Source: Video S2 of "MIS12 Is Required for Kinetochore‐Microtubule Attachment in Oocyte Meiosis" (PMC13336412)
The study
The authors delete Mis12, which encodes a protein of the outer kinetochore (KMN) network, in mouse oocytes using a floxed exon 3 and ZP3-Cre, and test what the protein does during meiotic maturation.

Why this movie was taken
It shows one Mis12-deleted oocyte; a control oocyte was filmed for comparison in a separate movie. The oocyte was injected with RNAs encoding EGFP-MAP4 (green, microtubules) and H2B-mCherry (magenta, chromosomes), kept in IBMX for at least 3 h, then washed into IBMX-free M2 medium for live confocal imaging at 37°C. Single panel, two colours merged. The microscope took 15 z-slices 3 µm apart (20x objective) every 10 min; how they were combined for the movie is not stated. The printed clock (h:min:s) runs from 0 to about 14 h 52 min over 90 frames. The bar is unlabelled in the frames; the matching figure gives 20 µm.

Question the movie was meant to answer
How do the spindle and chromosomes behave during meiotic maturation in an oocyte lacking MIS12?

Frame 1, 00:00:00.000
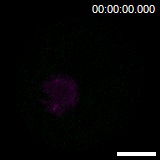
This fully grown mouse oocyte is still arrested at prophase I, with its nucleus (the germinal vesicle) apparently intact. H2B-mCherry fills a roughly 20 µm compartment lying off-centre in the cell, with one brighter patch that is probably condensed chromatin; the diffuse remainder is probably histone not bound to chromosomes, held in by the nuclear envelope. EGFP-MAP4 is faint and spread through the cytoplasm, so no spindle or large microtubule aster has formed, although the signal is too weak to exclude a fine network.

IBMX kept cAMP high by blocking phosphodiesterase, which holds CDK1 inactive. With the drug washed out, cAMP should fall and CDK1 rise, dissolving the envelope. In normal mouse oocytes, which lack centrioles, microtubules then grow from acentriolar organizing centres and around chromosomes, and are sorted over hours into a bipolar spindle. Bivalents align, the spindle moves to the cortex, and homologs separate as a small polar body is extruded.

Kinetochores couple chromosomes to this machinery. MIS12 links the inner kinetochore to NDC80, the main microtubule binder, and to KNL1, a platform for checkpoint proteins. Its loss could therefore disturb spindle assembly, alignment, anaphase timing or segregation; this resting nucleus cannot yet show which.

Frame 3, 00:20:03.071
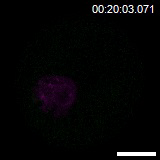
The oocyte is still in prophase I 20 minutes into filming. Its germinal vesicle still holds in the free H2B-mCherry, which would spread and thin into the cytoplasm within minutes if the envelope opened. Notches a few micrometres wide have marked the nuclear edge at all three time points so far. They change shape but stay on the side facing the nearest cortex, so they are probably dents in the envelope rather than breaches. Microtubules and dynein are known to stretch organizing centres along the mouse oocyte envelope, including within invaginations, before breakdown (PMC4501430), which could dent it in this way.

Inside the nucleus, H2B is now patchier, with brighter clumps and a faint ring around a dimmer area. That area is probably the nucleolus, which excludes histone and in fully grown mouse oocytes is often ringed by condensed chromatin; slight rotation or focus drift could have brought it into view, so this is not proof of new condensation.

EGFP-MAP4 remains diffuse, with at most a speck near the noise beside the notched edge and no aster. The wait fits the time CDK1 needs to build up after IBMX washout, and says nothing yet about MIS12, since kinetochores have no spindle to bind.

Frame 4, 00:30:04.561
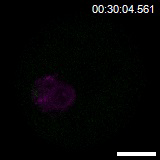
The oocyte is gathering microtubules against its germinal vesicle, which still holds its free H2B-mCherry at 30 minutes, so it remains in prophase I. EGFP-MAP4 forms a compact speck on the cortical side of the nucleus, about twice as bright as ten minutes ago and well above the noise elsewhere in the cell. It lies where the envelope has been notched, so it is probably an acentriolar organizing centre at the nuclear surface. In normal mouse oocytes such centres loosen and stretch along the envelope before it breaks down (PMC4501430), so this could be an early sign that CDK1 and PLK1 are rising.

The nucleus has narrowed into a rounded lobe toward the cell centre, with a shallow waist beside it, where it was more evenly rounded ten minutes ago. The ring around the dimmer, probably nucleolar region lies in that lobe. Pulling by microtubules could reshape a nucleus like this, but a different orientation could also explain it.

The brightest H2B clumps lie toward the cortical side, away from the nucleolar region. They are probably chromatin, but individual bivalents cannot be resolved, and no spindle has formed.

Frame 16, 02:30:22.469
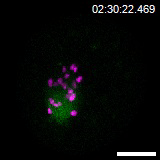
The oocyte has resumed meiosis and is in early prometaphase, with a growing microtubule mass but no bipolar spindle. The envelope opened between 30 and 50 minutes. At 40 minutes the nuclear edge next to the MAP4 focus had broken up into separate chromatin threads; by 50 the whole nucleus had shrunk to a ball of condensed threads. These compacted into discrete bodies, probably bivalents, by 70 minutes, as expected once CDK1 is active.

EGFP-MAP4 brightened steadily at the earlier cortical-side speck, which stayed in place beside the chromosomes, so that speck was probably the dominant acentriolar organizing centre. From about 80 minutes the chromosome cluster moved and lengthened away from this focus while microtubules extended among the chromosomes. The mass has since broadened to roughly 17 µm, and the chromosomes have spread over about 27 µm, many lying beyond its bright part.

Chromosome arms can be pushed by motors before kinetochores attach stably, so this spread is plausible without MIS12. Normal oocytes also begin with unaligned chromosomes; the lopsided arrangement could reflect Mis12 loss, but could also be early variation.

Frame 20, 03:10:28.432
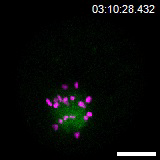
The oocyte is still in prometaphase, and its microtubule mass has grown into a rounded ball about 19 µm across with no distinct poles. Most chromosomes now surround this ball instead of trailing off one side. The shift was gradual: microtubules reached further among the outlying chromosomes, and the chromosome group moved several micrometres more than the ball. Two bodies still lie beyond it on the cell-centre side and one on the cortical side. Roughly 18 compact bodies can be counted, close to the 20 bivalents expected, so homologs are probably still paired.

In normal mouse oocytes, chromosomes are pushed to the surface of a microtubule ball before forming a belt around the elongating spindle. That can happen through arm-based forces, probably kinesin-driven, before stable kinetochore attachment, so it need not require MIS12. The earlier lopsidedness thus looks more like a passing stage than a Mis12 effect. The ball also shifted several micrometres, but mostly along the cortex: its centre stayed about 20 µm deep, so it is not yet being transported outward.

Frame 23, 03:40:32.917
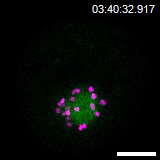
The oocyte is still in prometaphase, about three hours after its envelope opened. Its chromosomes are now arranged more evenly around the microtubule ball. The bodies beyond the ball on the cell-centre side have come closer to its edge, and the chromosome group has shortened from about 29 to 23 µm along the centre-to-cortex direction. Neighbouring chromosomes keep shifting between time points without settling into a plate, as expected while arm forces and unstable attachments dominate.

EGFP-MAP4 shows no focused poles, and only a few bodies overlie the ball's middle. The chromosomes may form a belt seen end-on, which would hide any bipolar axis, or lie scattered over the surface. Normal mouse oocytes took 3.4 ± 1.3 hours after envelope breakdown to form a stable bipolar spindle (PMC7253481), so this is not yet a clear delay from Mis12 loss.

The assembly has moved several micrometres, again mostly parallel to the nearest cortex and without coming closer to it; drift within the cytoplasm or oocyte rotation could explain this.

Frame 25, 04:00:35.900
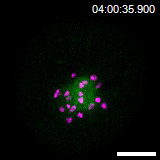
The oocyte remains in prometaphase without a bipolar spindle, and its chromosomes have become less orderly. The group has lengthened again from about 23 to 26 µm along the centre-to-cortex direction, so its earlier tightening did not last. Several bodies now lie clear of the microtubule ball on different sides, while four or five overlie its middle. This weakens the idea of a belt seen end-on and favours scattering over and around the ball, though a tilted belt remains possible. Arm-directed pushing without stable kinetochore coupling could produce this, as expected if MIS12 loss weakens NDC80 recruitment, but normal prometaphase chromosomes are mobile too.

EGFP-MAP4 still shows no focused poles, and the ball has hardly grown, so spindle sorting is not visibly advancing. About 19 bodies are countable, giving no sign that homologs have separated.

The assembly moved roughly 5 µm toward the cell centre, in steps at both time points, so it is not yet migrating to the cortex; oocyte rotation could contribute.

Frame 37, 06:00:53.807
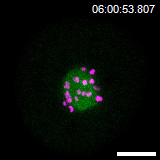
The oocyte is still in prometaphase about five hours after envelope breakdown. Its microtubule mass has grown, but its chromosomes have not aligned. Outlying chromosomes drew in first, and by about 05:20 nearly all lay on or at the edge of the mass. The mass then became better defined and slightly elongated, now about 22 by 18 µm and covering roughly a quarter more area than at 04:00. It is also slightly brighter, but cytoplasmic EGFP-MAP4 rose faster, so this reflects reporter build-up at least as much as denser microtubules. Probably the microtubules grew out to the chromosomes as well as pulling them in. This gathering is possible through arms or lateral contacts, so it need not mean stable end-on attachment.

Two rounded, chromosome-poor ends have appeared on roughly opposite sides and may be early broad poles, but no focused pole is visible. A short row of bodies crosses the mass, but most chromosomes remain scattered along and across it. In normal mouse oocytes, a bipolar spindle with chromosomes gathering near its equator is usual by this stage, so defective kinetochore coupling is now more plausible, though viewing angle could exaggerate the scatter. About 16 bodies are distinguishable with overlap, giving no sign of anaphase. The assembly lies near the cell centre, without cortical migration.

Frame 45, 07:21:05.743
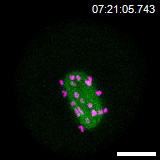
The oocyte has built an elongated, probably bipolar spindle without aligning its chromosomes, so spindle lengthening and congression have come apart. The mass stretched steadily from about 22 to 30 µm and narrowed to roughly 16 µm, consistent with motors such as kinesin-5 sliding antiparallel microtubules apart. This supports reading the earlier rounded ends as poles; they remain broad, which is common in acentriolar oocyte spindles.

Chromosomes lie along the whole spindle, some near both poles and several off its sides. A short row across it at about 06:30 dispersed within ten minutes, and several chromosomes also lined up along one flank, so they move without holding an equatorial position. Weak NDC80-dependent end-on attachment would explain this, and a tilted view could not readily turn a plate into such scatter. Defective coupling is now considerably more likely.

About 19 bodies remain countable, and no two groups separate, so this is not anaphase. The spindle has shifted only slightly off-centre.

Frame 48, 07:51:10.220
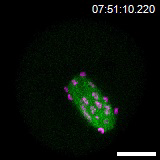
The spindle is still elongating and has begun moving toward the cortex, but its chromosomes remain unaligned about seven hours after envelope breakdown. It has lengthened from about 30 to 33 µm with little change in width, and EGFP-MAP4 on it looks stronger while the cytoplasm stayed level, suggesting more microtubules. It also turned gradually by about 15 degrees, and its leading pole came about 5 µm closer to the nearest cortex, to within about 4 to 5 µm of it. The oocyte's outline stayed still, so whole-cell drift does not explain this, although oocyte rotation could contribute; in normal oocytes, actin drives such pole-first migration.

A few chromosomes left the far pole for the mid-spindle, so movement toward the equator still occurs, perhaps through arm forces. However, bodies now sit at the tips of both poles, and a short row at 07:31, spanning only part of the width, broke up within ten minutes. Several bodies on the spindle look elongated along its axis, possibly bivalents under some tension or just arms lying along microtubules. Some attachment may therefore persist, without holding alignment. About 19 bodies remain, with no sign of anaphase.

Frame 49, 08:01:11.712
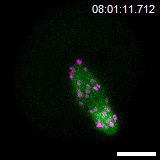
The oocyte has probably just entered anaphase I without ever aligning its chromosomes, about seven hours after envelope breakdown, and its cortex has begun to protrude. In ten minutes the spindle lengthened from about 33 to 40 µm and narrowed in the middle, much faster than before. Roughly 25 H2B bodies are now distinguishable, many smaller than the earlier 19, suggesting that separase has begun separating homologs; overlap makes the count uncertain.

The chromosomes form two loose groups, one bunched toward the cortical pole and one strung along the other half. A few bodies lie near the midzone, so segregation looks ragged, consistent with weak end-on attachment. Motor-driven midzone sliding could separate the groups without strong kinetochore pulling.

Anaphase despite misalignment fits a weak checkpoint, plausible if MIS12 loss reduces KNL1 at kinetochores; mouse oocytes without NDC80 also enter anaphase with a faulty checkpoint (PMC7253481), though normal ones tolerate some misalignment too. The cell body and the cortical pole moved about 7 µm relative to each other, and the cell outline now bulges around that pole. In normal oocytes, CDK1 loss at anaphase onset triggers actin-driven spindle migration and membrane protrusion (PMC6168559), so both probably mark the same switch.

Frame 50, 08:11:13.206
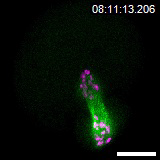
The oocyte is now clearly in anaphase I: two chromosome groups lie in opposite halves of the spindle, about 25 µm apart centre to centre, up from roughly 21 µm. The bodies that lay near the midzone have joined one group or the other, leaving a gap of about 9 µm. Parallel EGFP-MAP4 fibres fill it brightly, as expected of a midzone bundled by PRC1 and kinesins.

The spindle itself stayed near 40 µm, so sorting rather than further elongation dominated this interval. Each group still spreads over about 15 µm instead of forming a compact set, which fits weak kinetochore pulling at the poles. Overlap prevents checking whether homologs divided equally.

The whole spindle moved several micrometres further outward and turned about 15 degrees. The protrusion around its cortical half has widened to well over 20 µm, and the cell outline is notched at its base, so furrowing is probably starting there while the midzone is still about 8 µm wide. That would give an unusually large polar body, plausibly because the inner pole and midzone lie deep in the oocyte; long anaphase spindles are thought to predispose to large polar bodies in this way (PMC6168559).

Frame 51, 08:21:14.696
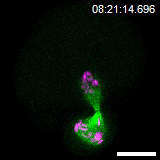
The oocyte has begun cytokinesis: a contractile ring has probably pinched the spindle midzone from about 9 to 2 µm within ten minutes, although no membrane or actin label shows the furrow itself. In anaphase, midzone microtubules and associated centralspindlin typically direct RhoA to drive actomyosin contraction. EGFP-MAP4 narrows at the waist and is densest just outside it, consistent with microtubules being compacted toward a midbody.

The forming polar body, roughly 25 to 28 µm across, strengthens the earlier reading of unusually large extrusion. The chromosome groups remain about 26 µm apart, so constriction has overtaken pole separation as the main event.

The inner group has tightened from about 15 to 11 µm long, but the outer one has fanned into two clusters with sparser chromatin between, suggesting a poorly focused outer pole. One elongated body, possibly a laggard, trails toward the waist but already lies on the polar body side. Weak kinetochore coupling could explain this raggedness; equal division still cannot be checked.

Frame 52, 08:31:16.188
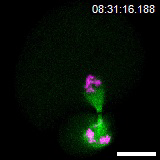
The oocyte is finishing cytokinesis, with its large polar body now joined to it through a microtubule bridge about 2 µm wide. A dark gap roughly 1 µm long crosses EGFP-MAP4 at the waist, where fibres were continuous ten minutes ago. This is probably a midbody, whose dense antiparallel overlap may exclude MAP4, although cut microtubules would look similar; it does not prove abscission.

EGFP-MAP4 has lost its bright concentration outside the waist, while the polar body cytoplasm now glows more than the oocyte's. Spindle microtubules there may be releasing MAP4 that the narrow bridge keeps from mixing back.

Chromosomes have packed together on both sides. The inner group is about 9 µm long, and the outer fan has condensed into two clumps, which drew from roughly 11 to 8 µm apart but did not merge, still suggesting a poorly focused pole. A faint, bent H2B strand, probably the earlier laggard, remains near the bridge on the polar body side, so no chromatin visibly spans the cut. Equal division cannot be checked.

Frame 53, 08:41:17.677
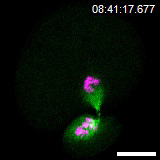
The oocyte and its polar body are losing their microtubule connection as telophase I advances. The single dark gap at the waist has given way to a faint, beaded thread about 1 µm wide and 4 to 5 µm long. Bridge microtubules are probably being lost around the midbody, but a thin membrane link could persist, so abscission is unproven.

The polar body's half-spindle has collapsed or folded. Its chromosomes have swung across the polar body and closer to the bridge, reducing the distance between the two chromosome groups from about 27 to 21 µm. Release of spindle tension, or rolling of the polar body on its bridge, could explain this better than reversed segregation. Its two clumps now form an irregular chain about 13 µm long, and the trailing strand is no longer distinct, having probably joined it. EGFP-MAP4 has spread around this chromatin.

On the oocyte side, the chromosomes remain condensed, in a curved mass about 9 µm long, and the tapering half-spindle persists. Equal division still cannot be judged.

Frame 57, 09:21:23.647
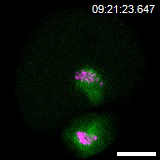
The oocyte is passing from telophase I towards meiosis II, apparently without an interphase nucleus. Its chromosomes stayed condensed, forming a ring-like cluster about 9 µm across, then loosened from about 09:11 and spread into a band of small bodies about 14 µm wide, with one lying apart. Microtubules now run among them and form a cap on their inner side, so the tapered half-spindle is probably being rebuilt into a meiosis II spindle. In normal oocytes, CDK1 rises again at this point as cyclin B is resynthesized. Whether these bodies are dyads or include single chromatids cannot be resolved.

The MAP4 thread at the waist had faded by about 09:11, and the spindle tip there has since blunted. Microtubule continuity is lost, though membrane abscission remains unproven.

In the polar body, chromatin swung back from the bridge by 08:51 and a MAP4 cone pointing to the bridge reappeared, so its half-spindle had probably rolled or folded rather than collapsed. That cone has since faded into diffuse MAP4 while chromatin stays clumped. The chromosome groups have moved apart again, from 21 to about 31 µm, which supports the earlier reading that the approach was not reversed segregation.

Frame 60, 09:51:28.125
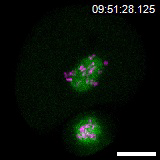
The oocyte has entered meiosis II and is building a new spindle, but its chromosomes are again unaligned. The old half-spindle's taper toward the waist vanished by about 09:31, leaving a rounded microtubule mass around the chromosomes. It has since become an oval about 20 by 14 µm, tilted roughly 50 degrees from the old axis, so much of the array has probably been reorganised rather than simply extended.

Chromosomes moved apart over the same half hour, from a 14 µm band to a field about 22 µm wide. Several now lie off the spindle's flanks. Arm-based pushing with weak kinetochore coupling could explain this, although early meiosis II is also normally disordered. Dyads and single chromatids still cannot be told apart.

The polar body did the same after its old half-spindle faded: its clump opened into a ring, then looser bodies, while EGFP-MAP4 gathered around them. It evidently kept or regained the capacity to assemble microtubules, probably because its large cytoplasmic share supplies enough tubulin and CDK1 activity.

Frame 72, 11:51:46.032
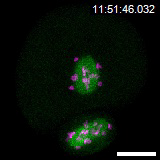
The oocyte appears to be holding in meiosis II with a spindle but no aligned chromosomes. Over two hours its spindle stayed about 20 µm long and narrowed slightly to 12 µm, while turning by roughly 40 degrees, back toward the polar body. Chromosomes kept changing places without forming a plate, and several still sit off both flanks, so this is hard to dismiss as early disorder and fits weak kinetochore coupling. The lack of anaphase is what EMI2-dependent arrest would give in a normal egg.

The polar body, sharing no visible microtubule link, built a spindle of its own. It stretched to about 32 µm by 10:31, nearly spanning the polar body, with chromosomes strewn from end to end. It then looked short and broad for at least 20 minutes before lengthening to about 25 µm. Tilting would foreshorten it, but the broadening suggests some real contraction too. No two chromosome groups stayed apart, so this was not completed anaphase.

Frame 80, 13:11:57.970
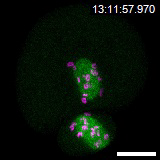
The oocyte still appears to be holding in meiosis II with a bipolar-looking spindle it cannot fill with an aligned plate. Over 80 minutes the spindle lengthened only from about 20 to 22 µm and stayed 11 to 12 µm wide, so its size is nearly steady. Chromosomes meanwhile kept moving: they mixed along the spindle, one reached the pole facing the polar body and another lies well off the opposite end's flank. A steady spindle with wandering chromosomes points to failed kinetochore coupling rather than slow assembly. No two sets separate, consistent with arrest.

The polar body's spindle repeatedly changed orientation, at times swinging widely within ten minutes. It looked about 15 µm long at 12:31 but 22 µm ten minutes later, without broadening while short, so tumbling probably explains much of this and weakens my earlier suggestion of real contraction. Its chromosomes remain scattered too, so the defect recurs in both cells. Whether the bodies are intact dyads still cannot be resolved.

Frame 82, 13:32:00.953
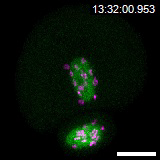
The oocyte is still holding in meiosis II, with a near-steady spindle about 23 by 11 µm and chromosomes that keep redistributing without aligning. One chromosome appeared at the pole far from the polar body by 13:21 and stayed there, while others remain at or beside the opposite pole and off a flank. Chromosomes that linger at the poles suggest that they are not being carried back to the equator, as weak kinetochore coupling would predict.

The polar body's spindle again swung widely, shortening from about 22 to 16 µm without broadening, then reaching 19 µm along a new axis. This continues to favour tumbling over true contraction. Its chromosomes, strewn along it 20 minutes ago, now form two loose clusters about 8 µm apart, leaving one end nearly empty. This could be early sister separation, but several bodies lie outside both clusters, the spindle has not lengthened beyond its earlier extent, and viewing angle could create the gap, so anaphase is not established.

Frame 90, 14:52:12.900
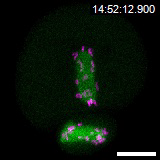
The oocyte is still apparently holding in meiosis II, but its spindle has gradually stretched from about 23 to 28 µm and narrowed from 11 to 9 µm. Weakly coupled chromosomes may offer little resistance to microtubule sliding. Several gathered at the pole facing the polar body by about 14:00 and stayed, with others around the far pole. More remain along the flanks and in the middle, so this looks like polar accumulation rather than anaphase.

The polar body's two clusters at 13:32 dispersed within ten minutes, arguing against my suggestion of early sister separation then. Its spindle kept reorienting and now spans about 24 µm, with uneven chromosome groups near its ends, roughly 15 µm apart, and several bodies between. Late, ragged segregation or continued polar drift could explain this, and filming ends before it resolves.

Over the movie, bipolar spindles formed and meiosis I divided without stable alignment, consistent with failed kinetochore coupling; whether this oocyte became aneuploid cannot be determined here.

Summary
Oocyte meiosis needs microtubules to build a bipolar spindle and kinetochores to hold chromosomes at its equator until separase divides them. This Mis12-deleted oocyte gathered a microtubule focus against its nucleus by 00:30, and its envelope opened between 00:30 and 00:50. Chromosomes gathered around a rounded microtubule ball by 03:10, but stayed mobile and scattered. The ball lengthened into a probably bipolar spindle of about 30 µm by 07:21, with chromosomes strewn from pole to pole.

Anaphase I probably began at 08:01, about seven hours after envelope breakdown, without a stable plate, and the cortex bulged around the outer pole at the same time. The spindle midzone narrowed by 08:21, and an unusually large polar body formed. The microtubule bridge was lost by about 09:11, though abscission is unproven. The oocyte then built a meiosis II spindle, as did the polar body. Chromosomes aligned in neither, and several lingered at the oocyte's spindle poles. The oocyte spindle reached 28 µm by 14:52 without clear anaphase, probably reflecting normal meiosis II arrest.

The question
The movie answers this partly. The oocyte assembles an elongated spindle but never holds its chromosomes at the equator (07:21 to 07:51), enters anaphase anyway (08:01 to 08:11), extrudes a large polar body (08:21 to 08:41) and fails to align again in meiosis II (09:51 to 14:52). In the companion control movie, chromosomes formed a plate by about 05:50 and held it until anaphase at about 10:30, and the polar body was visibly smaller. Two other Mis12-deleted oocytes filmed for the paper also scattered their chromosomes in both divisions and divided early, by about 06:30 and 07:10. An oocyte given Mis12 mRNA mostly aligned, apart from two chromosomes near a pole, which ties the scatter to MIS12 loss. That rescued oocyte divided by about 07:50, however, so these few movies cannot settle timing.

Failed kinetochore coupling explains this well, and anaphase despite misalignment suggests weak checkpoint restraint, but neither attachment nor checkpoint activity is labelled. Oocytes without NDC80 also misalign and divide with a faulty checkpoint, yet never form a stable bipolar spindle in meiosis I (PMC7253481). This spindle stayed elongated for over an hour, so some NDC80-dependent function may survive MIS12 loss. Overlapping chromosomes prevent testing for aneuploidy.

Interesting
1. The polar body, about 33 by 24 µm, assembled its own spindle, which lengthened and repeatedly reoriented (09:51 to 14:52). It may inherit enough cytoplasm to sustain M phase. Polar bodies of the control and the Mis12-rescued oocyte also kept microtubule arrays, so this does not itself require Mis12 loss. The spindle is clear; the cause is a guess. Polar body volume could be compared with spindle formation and a CDK1 activity sensor.

2. Scattered chromosomes sorted into two groups within about 20 minutes (07:51 to 08:11). Midzone sliding, residual attachment or pre-existing polar positions could each contribute. Sorting is clear; mechanism is uncertain. Kinetochore tracking, cold-stable fibre staining and midzone ablation or PRC1 depletion would separate these.

3. The oocyte's meiosis II spindle stretched from about 20 to 28 µm and narrowed by about 3 µm (11:51 to 14:52) as chromosomes gathered near its poles. Loss of kinetochore restraint on sliding is plausible, with moderate confidence; tilt contributes some error. Three-dimensional length measurements, MIS12 rescue and partial kinesin-5 inhibition would test it.

